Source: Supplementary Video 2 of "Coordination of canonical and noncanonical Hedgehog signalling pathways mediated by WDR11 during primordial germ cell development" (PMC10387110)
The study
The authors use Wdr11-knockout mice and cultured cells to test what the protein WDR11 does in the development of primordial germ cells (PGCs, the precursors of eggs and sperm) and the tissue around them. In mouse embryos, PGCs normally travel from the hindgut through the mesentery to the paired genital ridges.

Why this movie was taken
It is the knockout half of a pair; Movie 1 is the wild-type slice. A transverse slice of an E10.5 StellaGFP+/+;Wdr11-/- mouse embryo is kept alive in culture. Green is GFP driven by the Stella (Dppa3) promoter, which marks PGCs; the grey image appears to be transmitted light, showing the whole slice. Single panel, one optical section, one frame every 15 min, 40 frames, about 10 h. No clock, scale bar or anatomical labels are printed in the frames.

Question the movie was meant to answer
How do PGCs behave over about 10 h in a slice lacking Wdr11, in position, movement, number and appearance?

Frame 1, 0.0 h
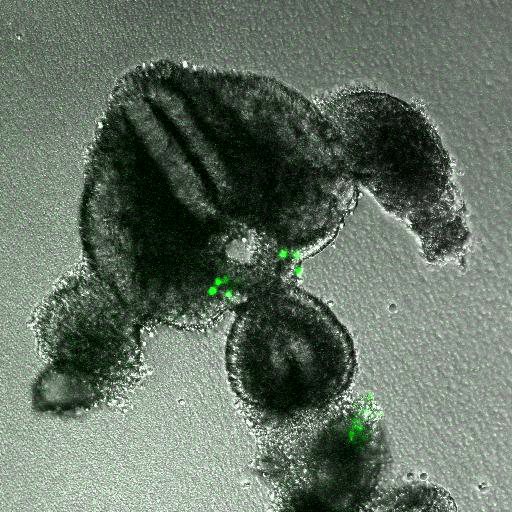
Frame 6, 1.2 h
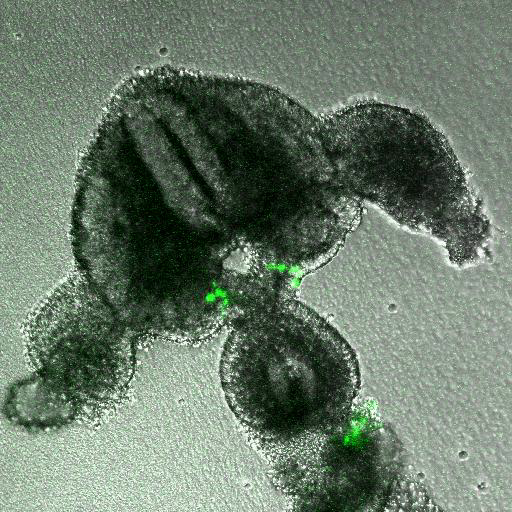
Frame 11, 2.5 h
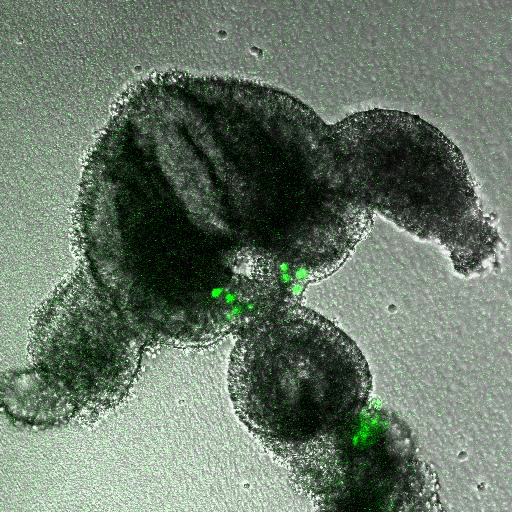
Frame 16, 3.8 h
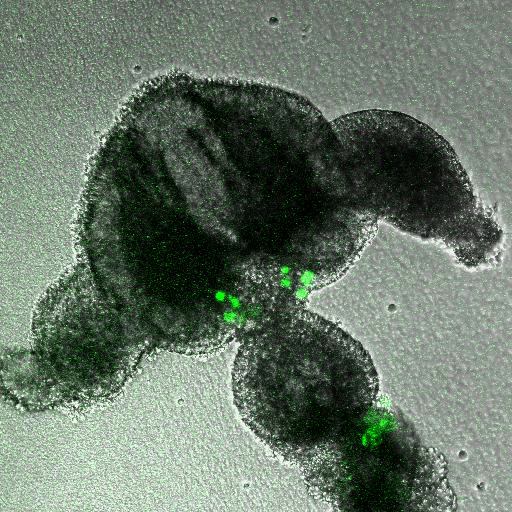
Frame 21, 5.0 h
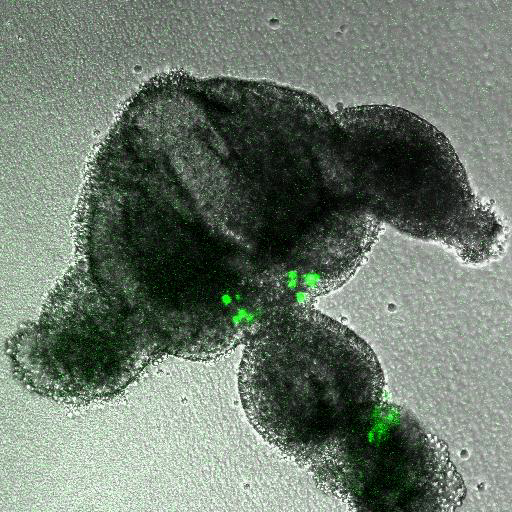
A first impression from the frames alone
The midline gap narrows while the slice grows, which may hide outward germ cell movement. Seen: the compact outermost cell beside the dark body wall and the innermost cell of the other group come steadily closer. By eye on the close-ups, their separation falls by roughly a third from 0 h to 9.8 h, with an intermediate value at 5 h. The distance between the outermost cells of the two groups changes little. The pale aortic opening between the groups shrinks and vanishes over about 0-4 h. Inference: the midline tissue probably converges as the vessel collapses and the mesentery root is squeezed, carrying germ cells inward, while the late outward moves on one side offset this. My earlier statement that the groups end about as far apart as they began would then be the sum of two opposing movements. Raw left-right spread would underestimate active migration in this slice, and any comparison with the wild type would need correcting for tissue strain. Cell identity across the whole movie is only moderately secure, and tilt of the slice could shorten the projected gap.

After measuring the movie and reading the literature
Two germ cells approach; midline tissue does not
In one mutant mouse embryo slice two inner germ cells end up closer together, but the tissue between them keeps its width or stretches, so the narrowing is not explained by tissue being squeezed together.

Depth, labelled somatic nuclei and a test of active crawling are unavailable, so the cause of what follows is inferred.

The first reader saw two germ cell groups draw closer in a Wdr11-mutant slice and proposed that midline tissue converges as the aorta collapses, hiding outward migration. The picture is right for one cell pair; the mechanism is not supported.

The compact left cell and the right cell that ends innermost approach from 89 to 52 px. Nearest-cell distance falls 35%, close to the reader's estimate, but the innermost right cell changes identity, and automatic linking breaks the right path once. The groups as wholes do not approach: centroid separation is 77 px at the start and 75 at the end, and outer span grows from 102 to 115 px. The lumen first enlarges, then closes mostly around 3-4 h.

If tissue convergence carried the cells, landmarks beside them should approach. With germ cells masked, they end at 82-96 px from 80 px under three window sizes, with a dip to 75 px in the smallest. Strain along the joining line is near zero at 4 h and positive later; three of three parallel lines end positive, and only the one nearest the vessel shows slight early shortening. An imposed 35% contraction was recovered as 25%, so a one-third convergence would have been detected, although the method leans toward stretch and I do not trust the size of the widening. The timing is mixed: 22 of 37 px of pair narrowing follows lumen closure, but the edge-to-edge gap narrows earlier.

Relative to local tissue, 6 of 12 mutant tracks finish more than 5 px inward, 1 outward and 5 neither. My reading, about 65% likely, is that some inner cells lag or move inward as lateral tissue grows. Crawling, passive lag and change of depth are not separated. If tissue widens, raw spread would overstate, not understate, outward movement, the reverse of the first reader's warning.

In the wild-type slice the vessel also closes and tissue does not converge (91 to 96 px). Its tracks lean outward (12 of 27, against 5 inward), but with one slice per genotype and crowded cells this supports no claim about the mutation.

The paper shows the frames in Fig. 2A but, in the text read, not the gap or strain, and states no correction. The same group's earlier study checked whole-trunk growth. What is left is a modest local caution about tracking in growing slices.

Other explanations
1. Midline convergence from vessel collapse (first reader). FOR: lumen closes; slight shortening on 1 of 3 lines; the edge-to-edge gap narrows early. AGAINST: strain on the cell line about zero at 4 h and positive later; most of the pair narrowing follows closure. As main cause: 10%.

2. Tilt or focus change. FOR: one plane; neural tube appearance changes. AGAINST: tilt should shorten tissue and cells alike. Depth change of single cells is untested. 15%.

3. Choice or swapping of cells. FOR: innermost right cell changes; centroid separation is unchanged; automatic linking breaks one path at frame 14. AGAINST: the left cell was followed through all 40 frames automatically and alone moves 23 px inward of tissue. Sole cause 10%.

4. Mutant-specific defect. FOR: wild-type tracks lean outward, 12 outward and 5 inward of 27, against 1 and 6 of 12. AGAINST: one slice per genotype, crowded wild-type cells likely swap, tracks not independent, anatomy differs. Not testable; no genotype claim is made.

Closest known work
Nearest: PMC7181751 (passages opened). Same group, same E10.5 StellaGFP slice assay. They measured whole-trunk growth over 10 h and argued that equal growth across treatments makes tissue change an unlikely cause of altered migration. Same concern; what is left here is a local tissue measurement at the midline in one mutant and one wild-type slice.
PMC12409985 (review, opened): tissue shaping, including the dorsal mesentery, can help or hinder mouse germ cell travel. Same idea; no slice strain measurement in the passages read.
PMC3188585 (passages opened): E11 slice films with germ cells clustering in ridges, and death of midline cells after loss of Steel factor. Does not measure a midline gap in the passages read.
PMC3652777 (abstract opening in search only): directional migration persists without a proper ridge.

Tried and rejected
21-px texture windows: right-side forward-backward error up to 17 px, and they give the least widening with a mid-film dip to 75 px. Automatic notch finder: hit its search limits, discarded; the earlier by-eye neck width (about 55 to 114 px) is not used as evidence because the notches may advance by fusion. Dark area: up 30% in mutant, but wild-type value inflated by a neighbouring slice. Principal-axis spread between genotypes: axis rotates and cells enter focus. Mutant versus wild-type inward/outward counts: reported, not tested statistically, since one slice each and linked fragments.

